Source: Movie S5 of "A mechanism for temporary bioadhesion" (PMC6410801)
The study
The marine flatworm Macrostomum lignano can repeatedly attach to and release from surfaces in seawater, using adhesive organs in its tail plate. The authors study two large candidate proteins, Mlig-ap1 and Mlig-ap2, and test by RNA interference whether they take part in attachment.

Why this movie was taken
It belongs to a set of RNAi movies (control, Mlig-ap1 alone, Mlig-ap2 alone, both together). This one is the double treatment, as the label burned into the frames says: "RNAi Mlig-ap1 and Mlig-ap2". Adult worms had their tails amputated and were treated with double-stranded RNA against both genes during 9 days of tail regeneration, then filmed live. In the attachment assay, a single worm is pipetted onto a microscopy slide in a small drop of medium. Movies of live animals were made with a Leica MZ16 F microscope. Single panel; no fluorescent marker is mentioned. Frame interval, playback speed and scale are not stated; many frames in the file are repeats.

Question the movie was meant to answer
How do worms treated with dsRNA against both genes move and interact with the surface after 9 days of tail regeneration?

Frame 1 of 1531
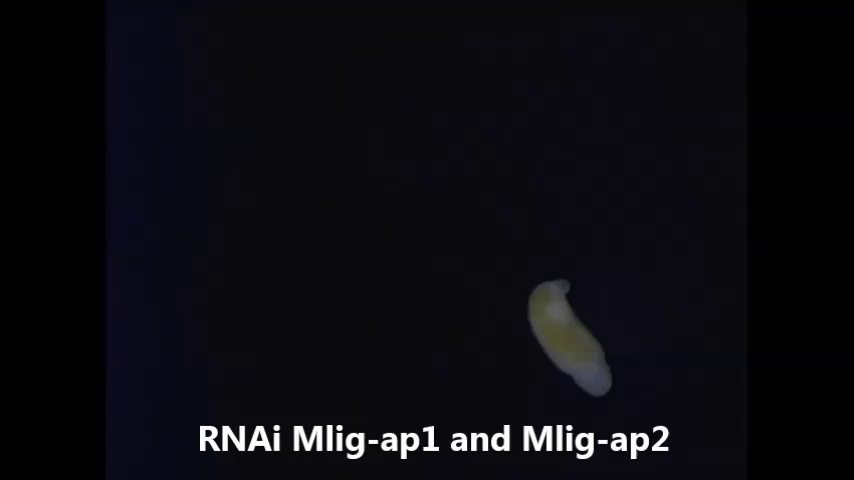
The animal is a small marine flatworm that glides on its ciliated epidermis and bends with its body-wall muscle, while its tail plate serves as a reversible anchor. Other work on this species describes about 130 adhesive organs there, each made of three cells (PMC4016567). An adhesive gland cell secretes the large proteins Mlig-ap1 and Mlig-ap2, a releasing gland cell is thought to supply the detaching agent, and an anchor cell bears stiffened microvilli that form a collar around both gland necks. In the study's model, Ap2 binds the substrate and Ap1 links Ap2 to the anchor cell's microvilli, so losing either should break the bond. Losing both reportedly leaves the worm without adhesive vesicles (PMC8621496).

Amputation forces the worm to rebuild these organs, and the dsRNA should leave the new gland cells without either protein. The test is whether the worm can still hold on when it moves.

At this moment the worm is intact. Its trunk is only gently curved, but one narrow end is hooked sideways, so muscle there is probably contracting. A pigmented gut, probably coloured by diatom food, fills the trunk between paler ends. I cannot yet assign head and tail confidently, because a folded tail plate and a bent head would look alike here. A single frame also cannot show whether any part is attached; that needs movement against a fixed point.

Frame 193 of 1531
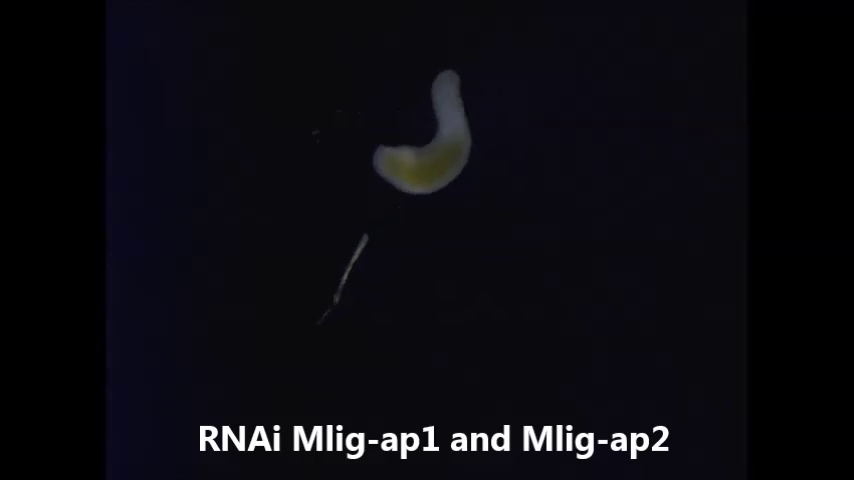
The worm travels freely, head first, with its tail following rather than holding it in place. Cilia probably supply the thrust, while asymmetric contraction of the body-wall muscles steers it through reversals and tight C- and J-shaped bends.

I can now assign the ends: the long pale end leads and turns first, so it is the head, and the small hooked end trailing behind the gut is the tail. A fibre that keeps its orientation, and so probably lies stuck to the slide, gives the fixed point I lacked. Relative to it, the tail shifts by up to about a body length between views, so the stage is being moved to follow the worm.

No lasting anchorage appears, as expected if the regenerated adhesive glands lack Ap1 and Ap2. However, brief attachments could be missed, and an untreated worm also glides without attaching. The tail repeatedly curls and straightens, so its muscles work; whether the curling is an attempt to attach is unclear.

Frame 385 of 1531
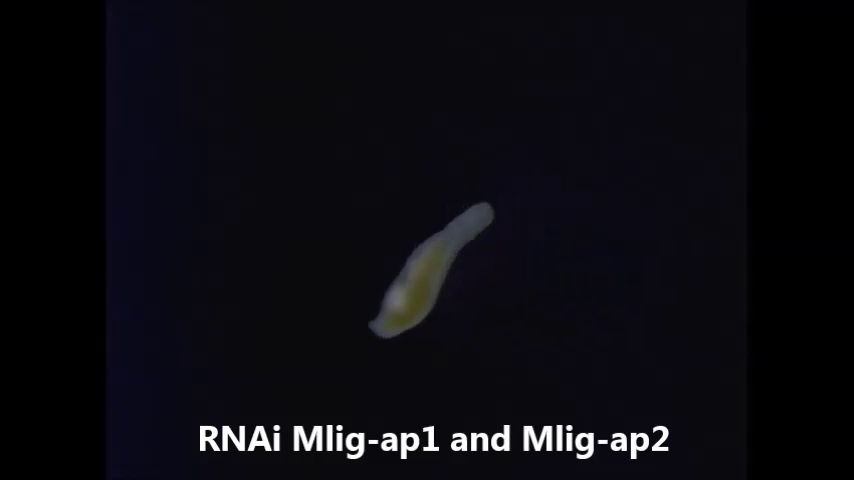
The worm makes a near-complete U-turn with its tail almost stationary, then glides away with its tail free. It first folds almost double, probably because muscles along one flank contract, then relaxes into a long, straight posture and bends again.

Measured against the fibre, the hooked tail moves only about a tenth of a body length while the head unrolls from the fold and swings out by well over half a body length. It then advances by nearly half a body length in a much shorter time and moves on. The pause could be a brief, weak grip. A related knockdown worm, lacking the anchor-cell filament protein, still presses its tail tip down and hesitates slightly without truly attaching (PMC4016567). It could also be simple uncoiling, in which the head travels while the rear waits, because most of the lengthening comes from opening the bend and the tail ends up close to where the head had been.

Either way the tail is soon free and the body is not held back, which supports gliding without lasting attachment, consistent with loss of Ap1 and Ap2. By the end the fibre is out of view, so the worm's shorter, wider-trunked shape shows contraction but not whether its tail is fixed.

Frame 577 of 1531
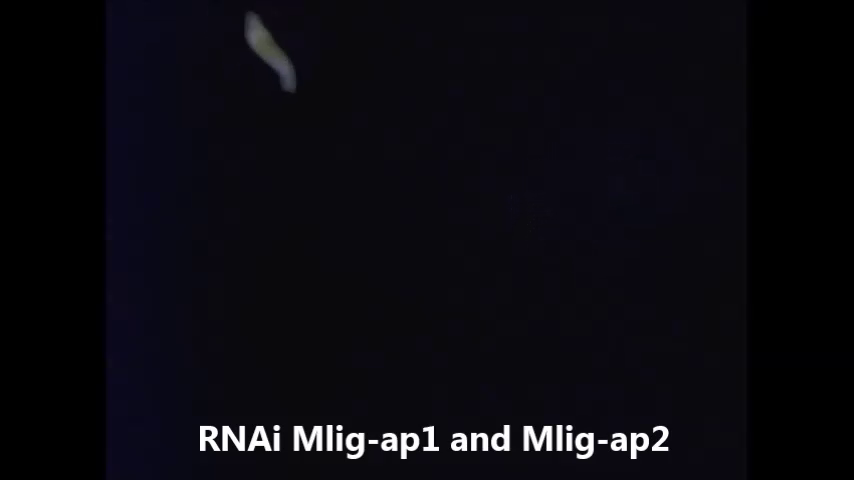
The worm keeps steering in alternating directions, so muscles along both flanks work after the double knockdown. It bends toward one side, folds into a tight arch toward the other, unrolls, then curls back the first way and straightens out. The head leads these turns. As the arch opens, the gut slides from one limb toward the crest, as expected of a gliding body following its head around a bend. The tail again curls inward and opens.

Through the later turns the tail stays within about a third of a body length in view while the head swings around it. That could mean a brief grip, or simply tight turning with the stage following the worm, and without a fixed landmark I cannot separate these. These turns therefore neither confirm nor rule out attachment.

Lastly, the worm's length and width both roughly halve; muscle contraction would widen a shortened body, so this is probably lower magnification or a new shot, and not a physiological response.

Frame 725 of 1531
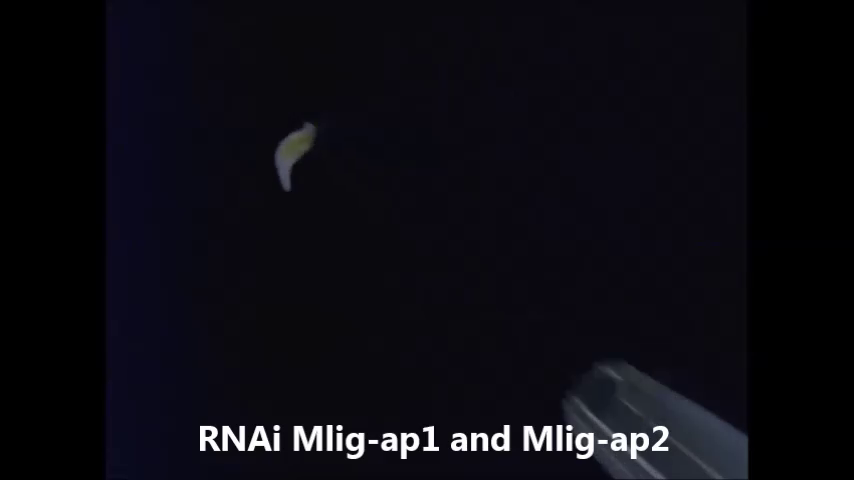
The worm now meets the mechanical challenge that matters for adhesion: it is drawn into a pipette and shot out again, and its tail does not keep it in place. It first glides and steers freely, then bends into a shallow U and brings its pale head to within a fraction of a body length of the opening. An instant later it is gone although the tip has hardly moved, and the field stays empty while the pipette draws back.

It then bursts from the opening as a motion-blurred streak, slows within a few frames and comes to lie more than three body lengths away. Leaving from the opening shows that it had been inside, so suction explains the loss and a jet the return. The liquid is not visible, but the speed is far beyond ciliary gliding. Its adhesive organs resisted neither flow, as expected without Ap1 and Ap2, although tail contact with the glass cannot be seen.

Once slowed it bends into an S and then a C, somewhat shorter and thicker, with its tail hooked. Its muscles therefore still contract, perhaps in response to the disturbance. Its persistently small size supports the earlier reading of lower magnification.

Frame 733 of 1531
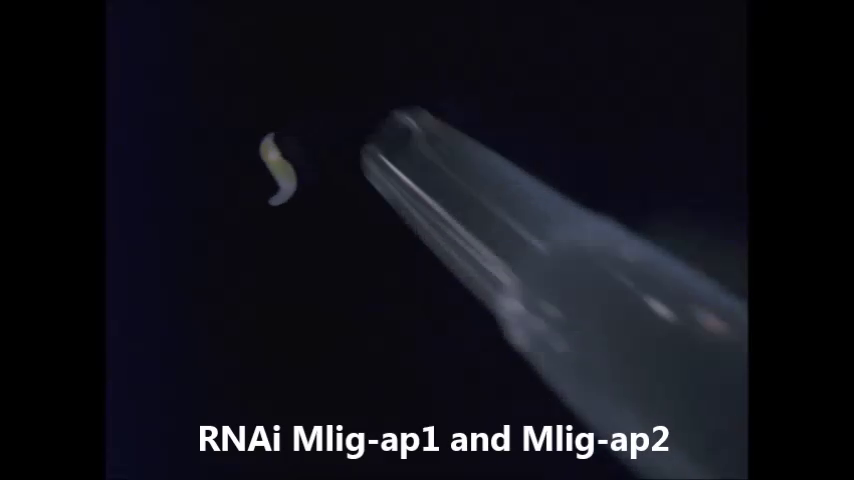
The worm, now several body lengths from where it was expelled, resumes bending and probably gliding head first, and its tail still does not act as an anchor. The pale head end moves forward and then bends to the opposite side, turning the body from a C into an S. Muscles on opposite flanks are therefore probably contracting at different levels of the trunk, so its passage through the pipette has not impaired its steering.

Behind the gut, the tail end shifts steadily by about half a body length into the space the curved trunk occupied, as expected if it follows the rest of the animal. No part of the body is drawn out from a fixed tail, although without a fixed landmark a stage shift could account for some of the movement.

Meanwhile the pipette advances to about one body length away, but the worm is not displaced. This is the approach to a second challenge, not yet a test of grip, so the case for lost adhesion still rests on the earlier uptake and expulsion.

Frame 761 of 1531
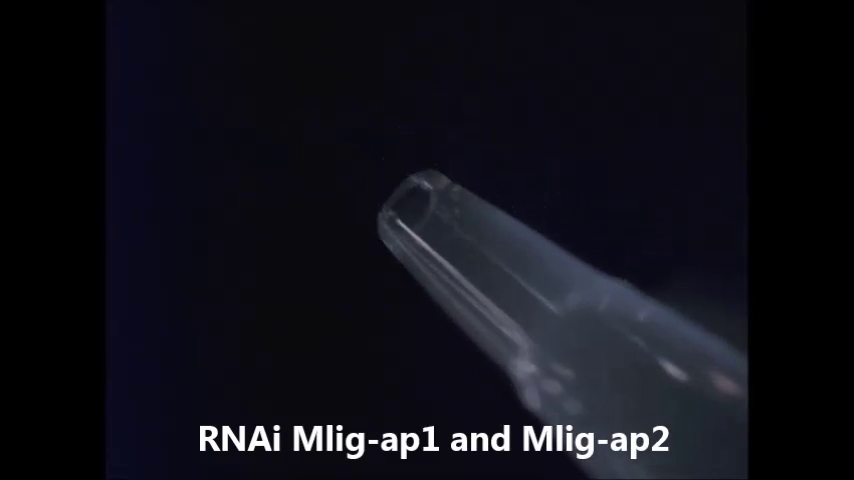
The worm is drawn into the pipette a second time, so its tail again gives no lasting hold. Just before this, the body shortens and thickens, probably through longitudinal muscle contraction, while the head swings toward the opening. It then lengthens again and bends its pale front end away. The tail drifts only about a fifth of a body length through this turn, which could mean a brief grip or simply pivoting on the spot.

The worm is then gone although the tip has barely moved, and a faint smear with the tint of its gut runs up the bore into the wider part for one view before clearing. That is the expected trace of a worm being sucked up too fast to be resolved, so suction is the best explanation. Any residual attachment was too weak to resist it. Repetition strengthens the case for failed adhesion and fits a loss of Ap1 and Ap2, but flow strength is unknown. In the companion control movie, a worm stays in place with a pipette working as close or closer, though the flow there is also unmeasured.

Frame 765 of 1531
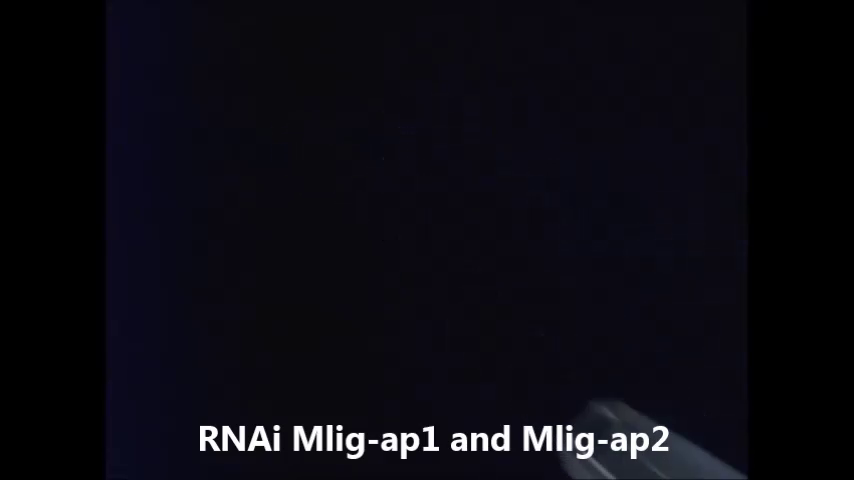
The worm stays out of view while the pipette draws back, so nothing new about its behaviour can be read here. The retreat does uncover the ground the tip had been hiding, and no worm is lying there. This makes it unlikely that the animal was simply concealed under the tip and still holding on, and it strengthens the reading that its tail lost contact with the slide, or had none, during the second challenge.

The worm is most likely being carried inside the wider part of the pipette, which leaves view as it withdraws. That would mean that any bond made by its regenerated adhesive organs was weaker than the suction, as expected without Ap1 and Ap2. The empty field cannot show whether the tail was in contact with the glass when the flow began.

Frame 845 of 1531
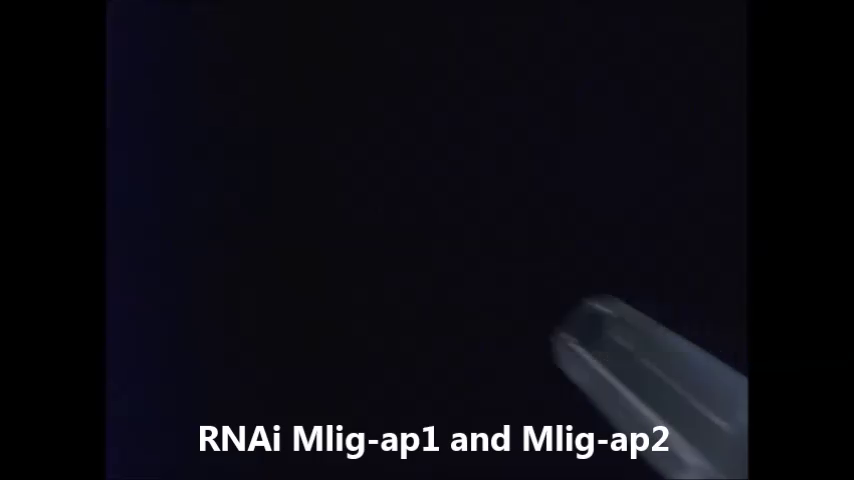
The worm is shot out of the pipette and carried off without catching hold of anything. The pipette first draws back almost out of view, returns and stays nearly still over an empty field. A pale smear then appears inside the narrow tip, and an instant later the worm is in open water about three body lengths from the opening and in line with it. It keeps moving the same way, covering about two body lengths and then less in each successive view, until it leaves the field. This slowing is what drag does to a body thrown by a jet, and it confirms that the second loss was suction.

In flight the worm is a compact oval around its pigmented gut, without the long curved outline of gliding. It is probably contracting longitudinal muscles in response to handling, although foreshortening could contribute. Its tail neither kept it on the pipette wall nor brought it to rest on the glass, as expected without Ap1 and Ap2. A worm tumbling in the flow may never have touched glass, however, so this passage tests attachment only weakly.

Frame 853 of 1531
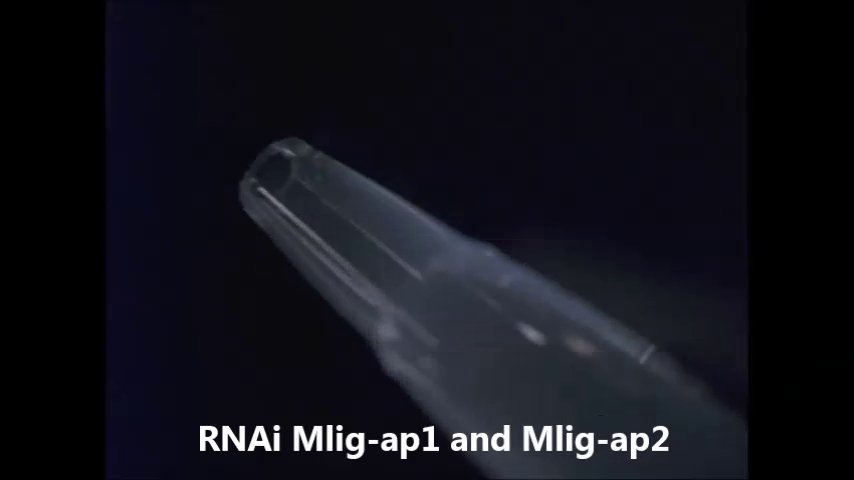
The worm stays out of view, so this interval adds nothing direct about its adhesion or behaviour. The pipette advances across the field and then slows, bringing its narrow tip and the start of its wider part into view. No elongated or contracted body with a pigmented gut is recognisable inside, as expected after the expulsion just seen. Two bright spots in the wider part keep nearly the same place relative to the tip as it moves, so they are probably reflections, not the worm.

The open ground around the tip also shows no worm, so nothing suggests that its regenerated tail caught the slide within this field. That absence is weak evidence for lost Ap1 and Ap2 function, because the worm was moving out of view when last seen and could have attached beyond the edge. It needs to be seen on the glass again, and then exposed to flow, for another useful test.

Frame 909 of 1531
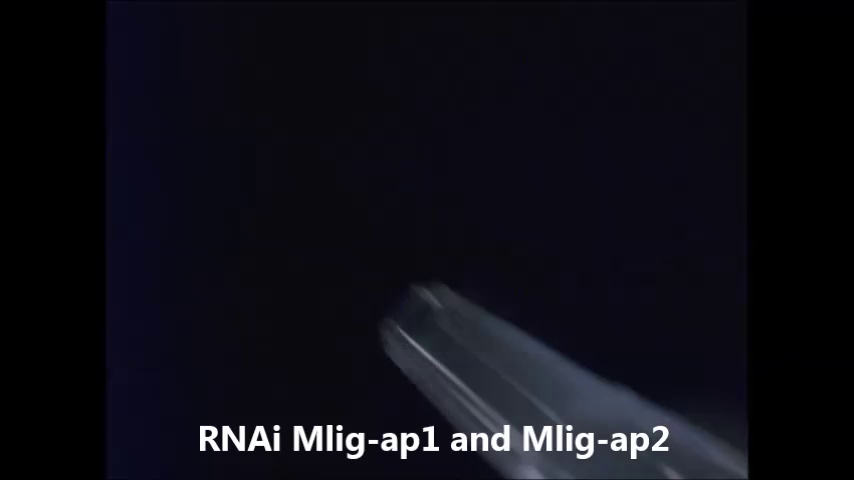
The worm is in view again, still bending actively, and is then sucked into the pipette a third time, so its regenerated tail again gives no lasting hold. It comes in from the edge of the field, compact with a narrow end protruding, lengthens into a curve and swings its body around. It then shortens to about two-thirds of that length just before it is taken. Body-wall muscles are therefore still bending and contracting it after handling, which argues against paralysis or severe injury as the reason it fails to hold. The last contraction may answer the flow as it begins.

While turning, the worm shifts by only about half a body length between views, which could mean a brief grip or pivoting, especially with no fixed landmark. It is then caught in one view as a blurred, drawn-out streak running into the mouth of the stationary tip, from more than a body length away, and is gone in the next. The whole body travels into the opening instead of stretching from an anchored tail, as expected if Ap1 and Ap2 function is missing. Contact with the glass just beforehand is not certain, so it may have been drifting.

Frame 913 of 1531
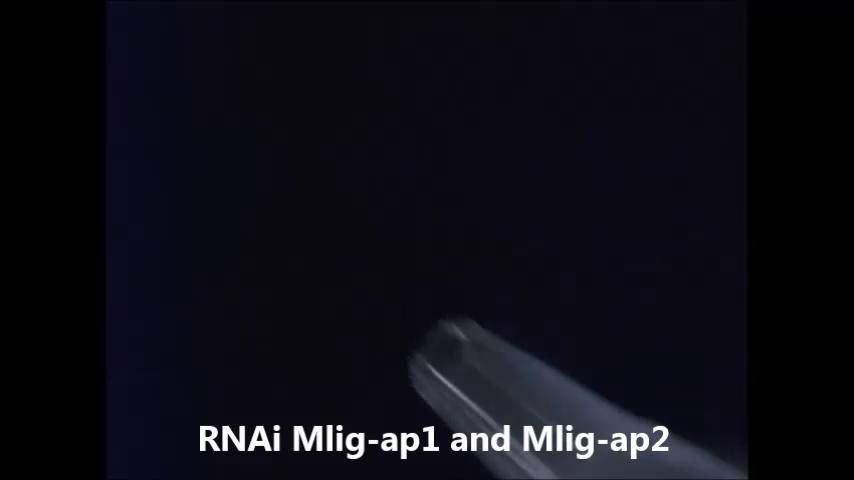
The worm remains out of view, so this short interval shows nothing new about its movement or its grip. The pipette draws back slightly, and no worm is lying on the strip of ground its tip had covered, as expected now that the animal has been seen passing into the opening. It is not recognisable in the visible part of the pipette either, so it is probably held farther back.

The uptake just before means that any bond made by the regenerated adhesive organs gave way, as expected without Ap1 and Ap2, provided the tail was touching the glass at the time. The empty field adds no independent test of that.

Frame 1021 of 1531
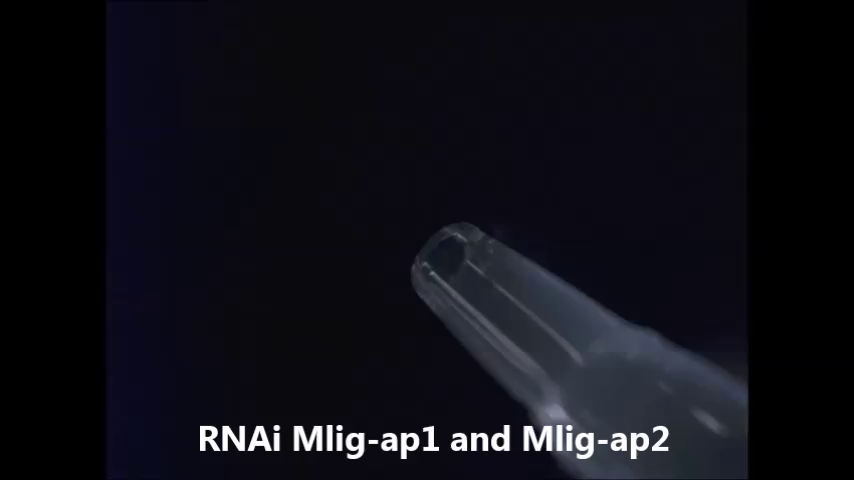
The worm is expelled once more and again fails to stay where it is thrown. The pipette withdraws further and hovers almost still over an empty field. The worm then flashes into view as a small, rounded body well away from the tip, out ahead of its opening, and is gone by the next view, before the pipette advances again. It must have left at speed, since no gliding worm could cross that distance between views.

Its outline is much shorter than when it glides, close to a ball around the pigmented gut. Longitudinal muscles are probably contracting hard, as in the earlier expulsion, though seeing the body partly end-on would also shorten it. Neither the pipette wall nor the slide holds it within this field. That fits a tail without Ap1 and Ap2, but the worm may have been in open water throughout, so it is a weaker test than the uptake. Later views of this interval show only the pipette and empty ground.

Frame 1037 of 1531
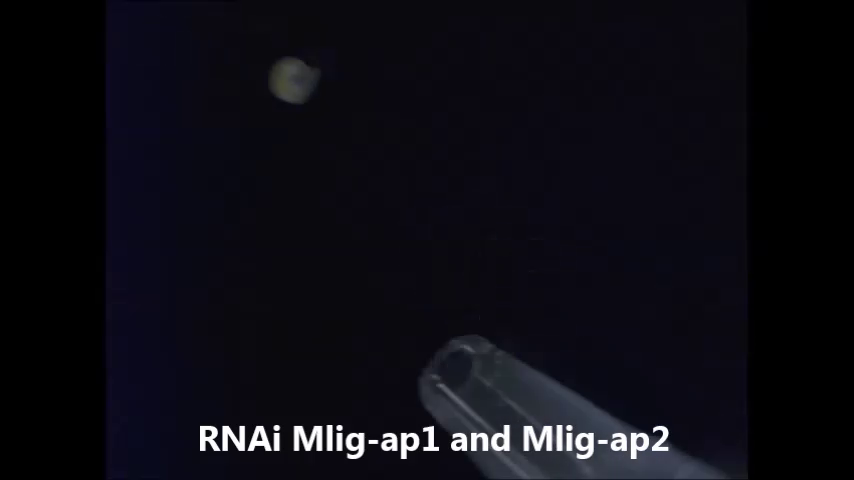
The worm is back, curled into a tight ring with its pigmented gut around a small dark gap. Longitudinal muscles along one flank are probably contracting hard, perhaps as a response to the recent expulsion. The gap swings progressively round, through perhaps a third of a turn, so the coiled body seems to be rotating. Ciliary beating could turn a loose animal this way, as could tumbling in residual flow or further muscle movement. I see no tail held out as an anchor.

The worm enters at the far edge of the field, well away from the pipette, then moves steadily inward over several views while the tip moves the opposite way to its earlier advance. This fits a worm that had been thrown beyond the edge and is now being brought back by moving the stage, and not a fresh expulsion. Free rotation would fit lost Ap1 and Ap2 function, but a curled worm may have no tail contact with the glass.

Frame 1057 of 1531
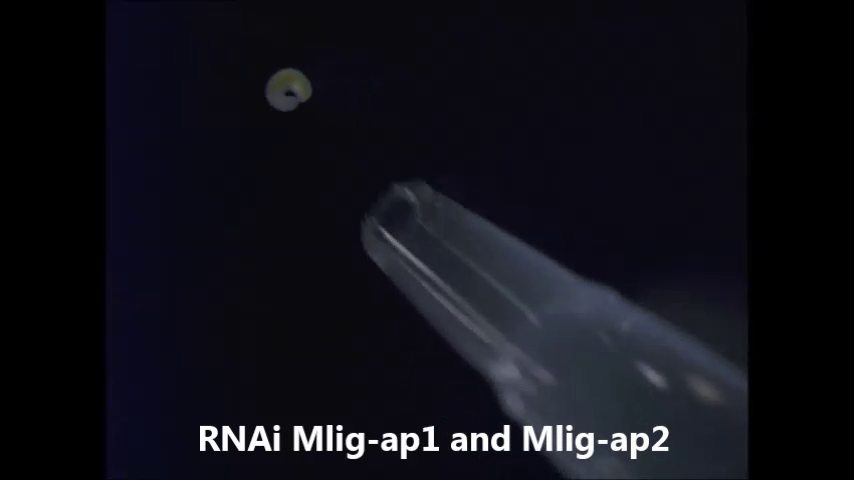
The worm circles actively, head first, while held in a tight curl. Its pale front end reaches out of the ring, sweeps around the trunk through at least half a turn and folds back in. The pigmented gut follows in the same direction, from one side of the ring to the opposite side. This order favours ciliary gliding steered by sustained contraction along one flank, with brief relaxations that uncurl the head. It makes the passive tumbling I considered earlier less likely, because drift would turn the body as one piece and would not send the head out first.

The tail end travels around the circle too, so it does not appear to be a fixed pivot. The whole animal stays within about one ring diameter, which tight circling alone can explain. This fits, but does not prove, lost adhesion, since a competent worm can also circle unattached. The pipette approaches to within a few ring diameters without displacing the worm, so grip is not yet being tested again.

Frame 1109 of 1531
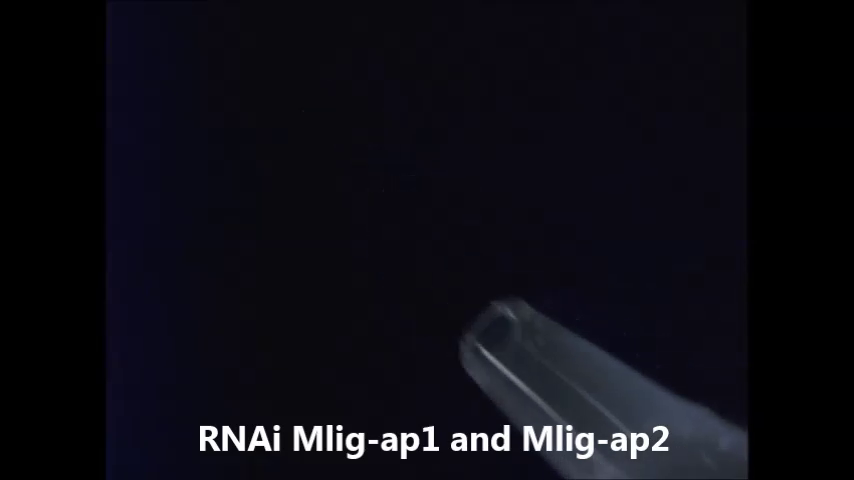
The worm opens out of its tight curl and is then lost into the pipette for a fourth time, so its regenerated tail again gives no lasting hold. Its pale head end first reaches out of the ring, then sweeps on around as the trunk opens into a C, and the pigmented gut follows in the same direction through about half a turn. This continues the head-first circling and suggests that the flank muscles are relaxing enough to let the body lengthen.

The worm then vanishes from about a body length in front of the tip, which stays almost still, and the pipette withdraws only afterwards. The passage itself falls between views, but a worm was caught entering the opening in the previous loss, so suction is much the likelier cause here too. No worm is recognisable in the visible part of the pipette or on the ground it uncovers.

Because the animal was moving actively just before, paralysis is an unlikely cause. Weak or absent adhesion fits loss of Ap1 and Ap2, although tail contact with the glass remains unproven.

